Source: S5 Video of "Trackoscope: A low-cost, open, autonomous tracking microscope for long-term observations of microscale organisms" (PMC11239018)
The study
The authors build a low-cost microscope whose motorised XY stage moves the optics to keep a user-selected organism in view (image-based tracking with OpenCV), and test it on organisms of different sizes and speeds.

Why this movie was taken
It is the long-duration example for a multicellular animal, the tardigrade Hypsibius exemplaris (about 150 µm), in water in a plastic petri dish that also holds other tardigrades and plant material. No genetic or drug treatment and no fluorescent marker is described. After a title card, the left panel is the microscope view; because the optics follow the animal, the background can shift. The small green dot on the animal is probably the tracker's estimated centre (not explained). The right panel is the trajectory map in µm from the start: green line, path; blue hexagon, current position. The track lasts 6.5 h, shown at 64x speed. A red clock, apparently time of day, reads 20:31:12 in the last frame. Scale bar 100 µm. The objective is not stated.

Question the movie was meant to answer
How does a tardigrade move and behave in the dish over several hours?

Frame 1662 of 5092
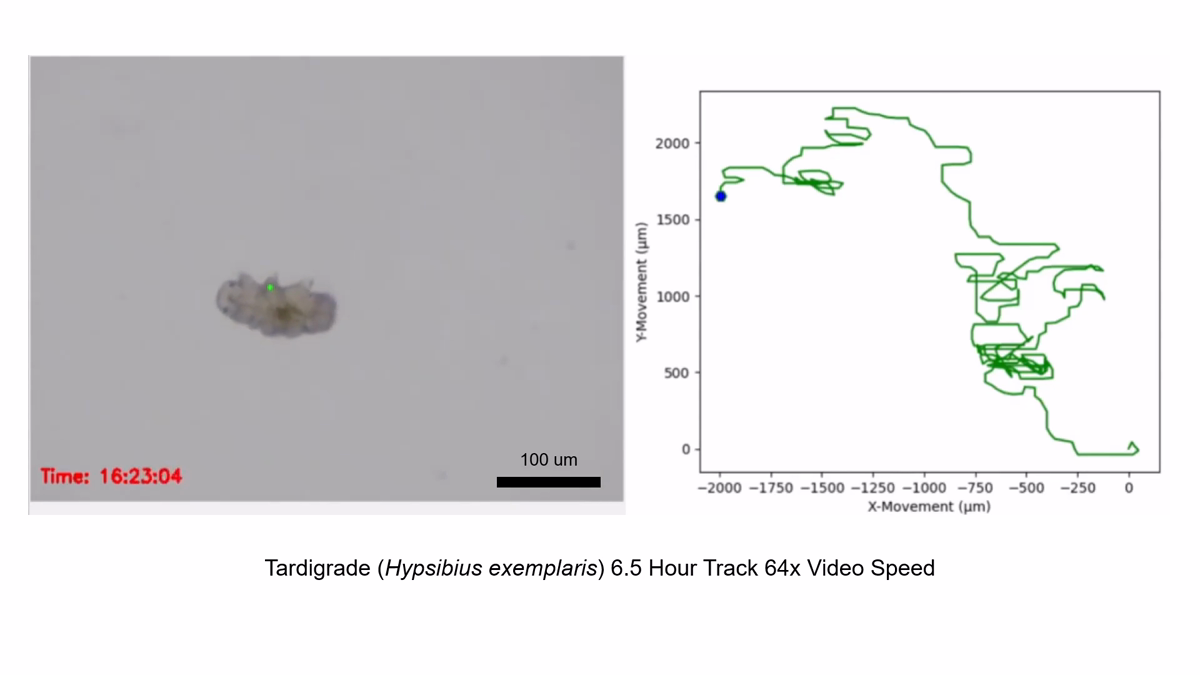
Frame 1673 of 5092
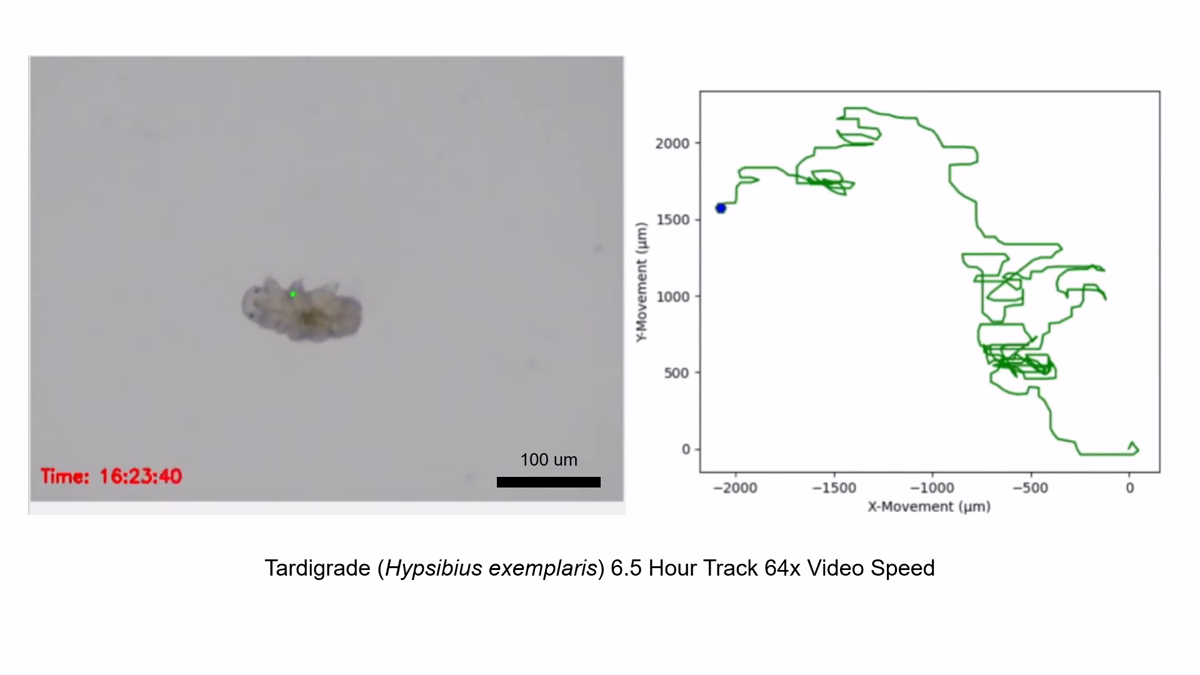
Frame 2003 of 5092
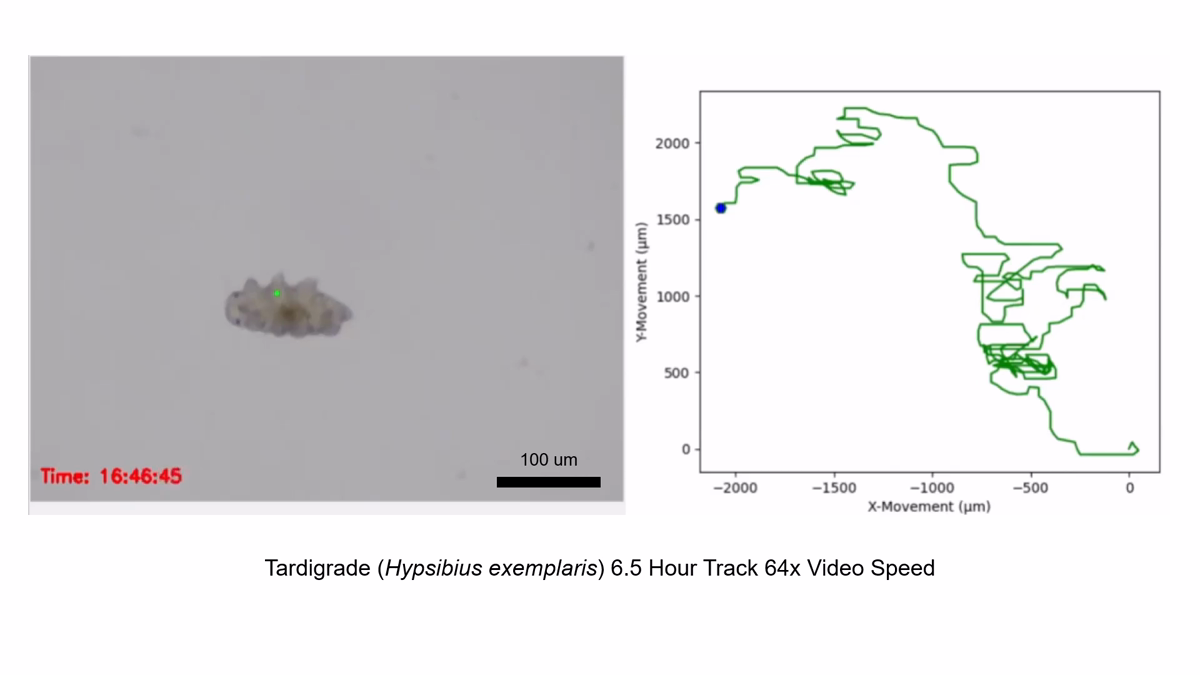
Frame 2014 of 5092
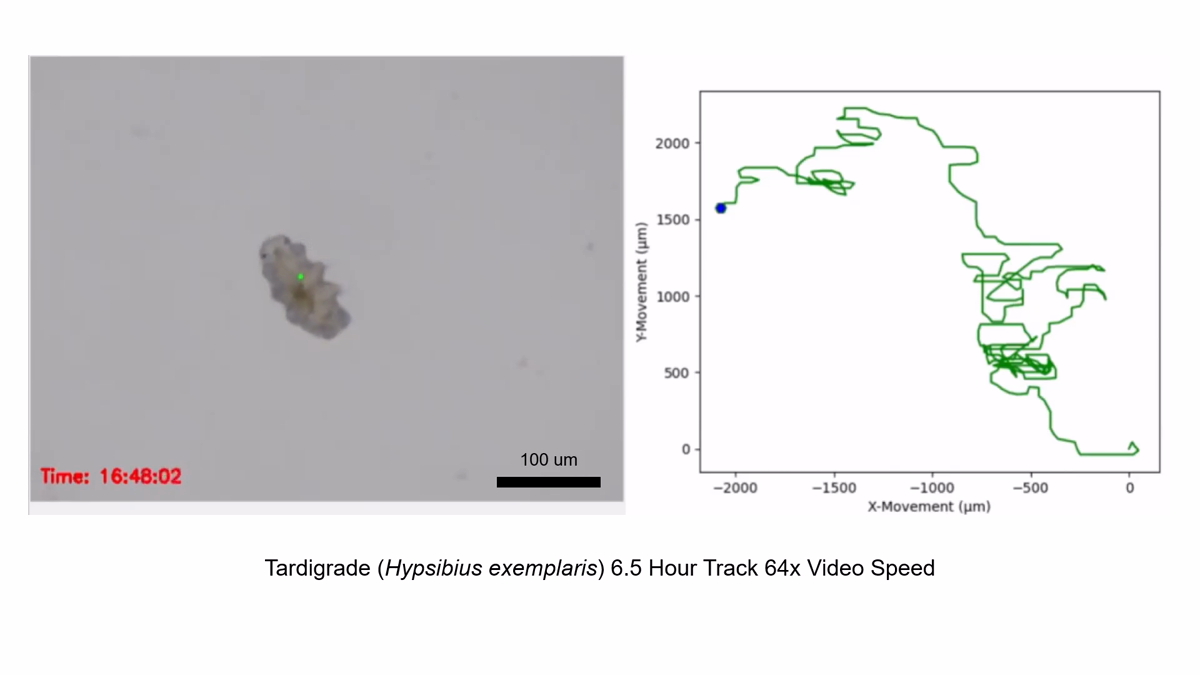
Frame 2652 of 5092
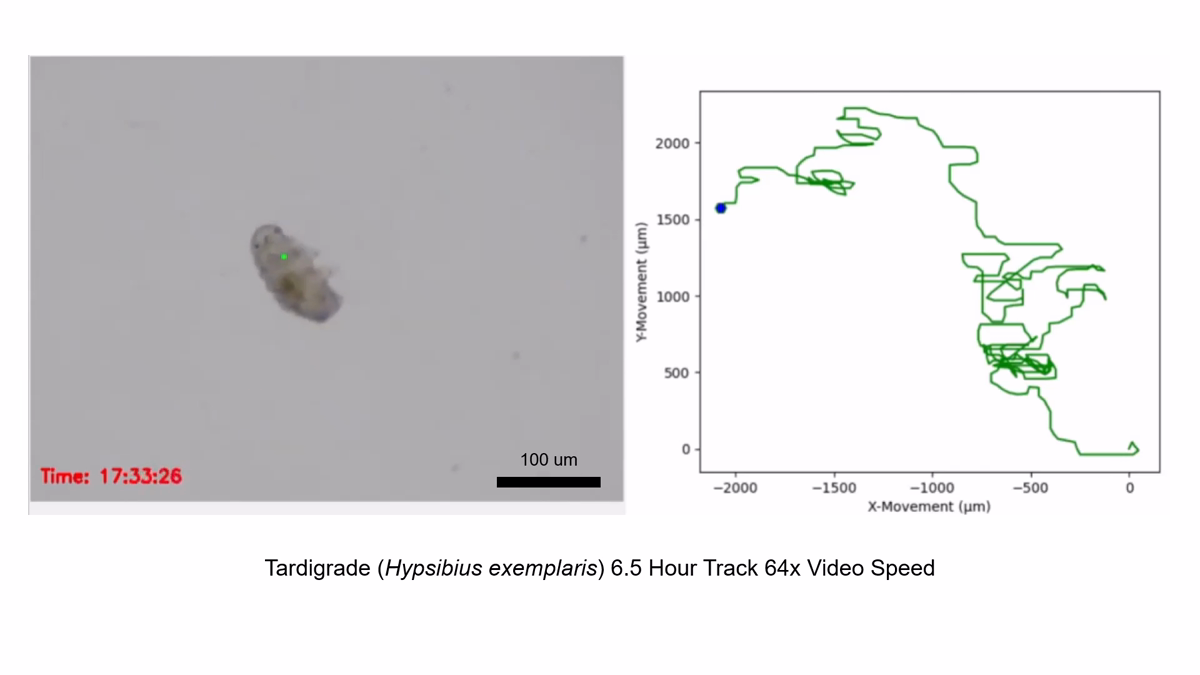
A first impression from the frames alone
Stopping comes first and trunk shortening follows minutes later, in both rest-like bouts. Seen: the animal stops twice while long (about 165 µm near 16:10; 160-165 µm from 18:45:36). It keeps its place against fixed specks or clumps and only minutes later shortens to about 120 µm (by 16:23) and about 130 µm (18:52-18:58), becoming broader with legs spread. It holds this squat form for most of about 117 and 74 minutes and is near 150-160 µm again soon after leaving. Established: shortening longitudinal muscles broaden a fluid-filled body of fixed volume. Inference: this order, seen twice, suggests a settling sequence with a slow change in muscle tone, possibly a sleep-like state, and not simply failed walking. A tun is unlikely because the legs stay spread and the animal is in water. Stranding on its back, tilting, or gripping the plastic could also shorten the outline.

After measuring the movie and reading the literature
Resting tardigrade shortens lengthwise after it stops
One tardigrade filmed for six hours took two long rests, and in both it stopped walking while still long, then over the next ten or so minutes shortened by about a fifth to a quarter, and stayed shorter than when it stopped until it left.

First, what could not be tested: one animal and two rests, no side view, no test of arousal or rebound, and no short pauses to compare with (0 of 117 active intervals was still). Cause and meaning therefore stay open.

What is seen: a Hypsibius exemplaris followed for about six hours rested twice, for about 117 and 72-74 minutes. In 2 of 2 rests it stopped while long and shortened afterwards. Against fixed specks it is in place from frame 1486 and from frame 3628, with a long axis near 167 µm. About 13 and 11 minutes later it measures 122 and 131 µm. The later rest median is 27-28% below the tip-to-tail length at the stop, and mean width has risen from 55 to about 61 µm. Fitted onset comes 1 minute after the first stop and 4 after the second, so the first bout is a decline that begins almost at once. The reader's second stop time is about two minutes early.

The change is not mainly optical: thresholds agree, the resting outline is sharp at both ends and the front widens. It is not only hind-leg retraction, because the distance from head to gut spot also falls by a quarter.

Several measurements speak against one smooth settling programme. The front shortened first in bout one and the rear first in bout two. Some shortening came in steps with rolling or hind-end retraction. In bout one, length rose again to 133 µm, fell to about 108 and returned to about 130, and 30 of 154 intervals held clear movement, against 0 of 86 in bout two. The body widened less than a fixed-volume cylinder should, and the tail began less sharp than the head. Arching, rolling or initial tilt therefore contributes. Fast re-extension, 116 to 167 µm in one 38-second step, was clear in 1 of 2 exits; a clock gap interrupts the other.

I favour a partly gradual, partly stepwise drawing-in to a resting posture, probably by muscle. The order may be nearly trivial, because walking stretches the animal.

The source paper reports the two breaks, not the posture (Figs 3 and 4 opened). The nearest opened result is posterior compression at brief stops before turns (PMC11410187). What is left as new is a whole-trunk shortening over minutes, kept through rests of more than an hour, in one animal. The other two tardigrade clips contain no rest.

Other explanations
Trivial ordering (about 40%, compatible with the above): straight walking keeps the body stretched, so a rest posture can only be reached after the stop; only the minutes-long course then needs explaining. With two bouts and no short pauses it cannot be tested.

Ventral arching or rolling as a major contributor (about 20%): for, legs on one side at frames 1558-1675, mouth tube lost from view near 3736, and too little widening. Against, both head-to-gut and gut-to-tail shorten.

Pitch or tilt as the main cause (about 7%): for, the tail edge is less sharp when long. Against, about 40 degrees of tilt would be needed at rest, when both ends are sharp.

Fluid or osmotic volume loss (about 7%): for, about 15% lower outline-derived volume. Against, re-extension within one 38-s step in bout 2.

Hind-leg retraction only (about 5%): explains some steps, not the 25-27% fall from head to gut.

Stuck or slipping on plastic (about 5-10%): it leaves spontaneously, and shape change falls about 50- to 100-fold; repeated leg movement in bout 1 leaves some room.

Focus or threshold artefact (under 3%): a check. Tun (about 1%): legs stay out, in water, still moving.

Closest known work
Nearest, PMC11410187 (passages read): in H. exemplaris clips of about 139 s, animals at stops 'ceased walking, compressed posteriorly, and oriented toward a new direction'; a high width:length ratio goes with slower walking. Same: shortening tied to a stop. Left as new: shortening of both trunk halves over minutes, kept through rests of more than an hour.

PMC3877342 (passages read): muscle-dependent lengthwise contraction in tun formation of Richtersius. Different: drying stimulus, leg withdrawal, 87% volume loss.

PMC11239018 (source, passages read): the same two rests called breaks; posture not described.

PMC11879619 (passages read): PDF peptides suggested to act on locomotion and osmoregulation; no rest posture in the passages read.

PMC8427173 (passages read): walking coordination only.

PMC4099128 (abstract opening only): posture of sleeping C. elegans.

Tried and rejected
Defocus as the cause: rejected on bout 2. Short pauses as an internal control: none found (0 of 117 intervals after frame 1300; before frame 1440 only 2 of 154 intervals had a shape change below 0.03, one of them while the animal was displaced). The start of the movie as a third case: the animal is bent and staying in place, not straight and squat. S2 and S6 as repeats: no rest. Asymmetry of slow entry and fast exit as a general claim: kept for 1 of 2 exits only. Two segmentation scripts failed on scale-bar detection before the working one. Ten searches at most were allowed and older tardigrade monographs were not reachable, so 'not found in print' is limited to that.

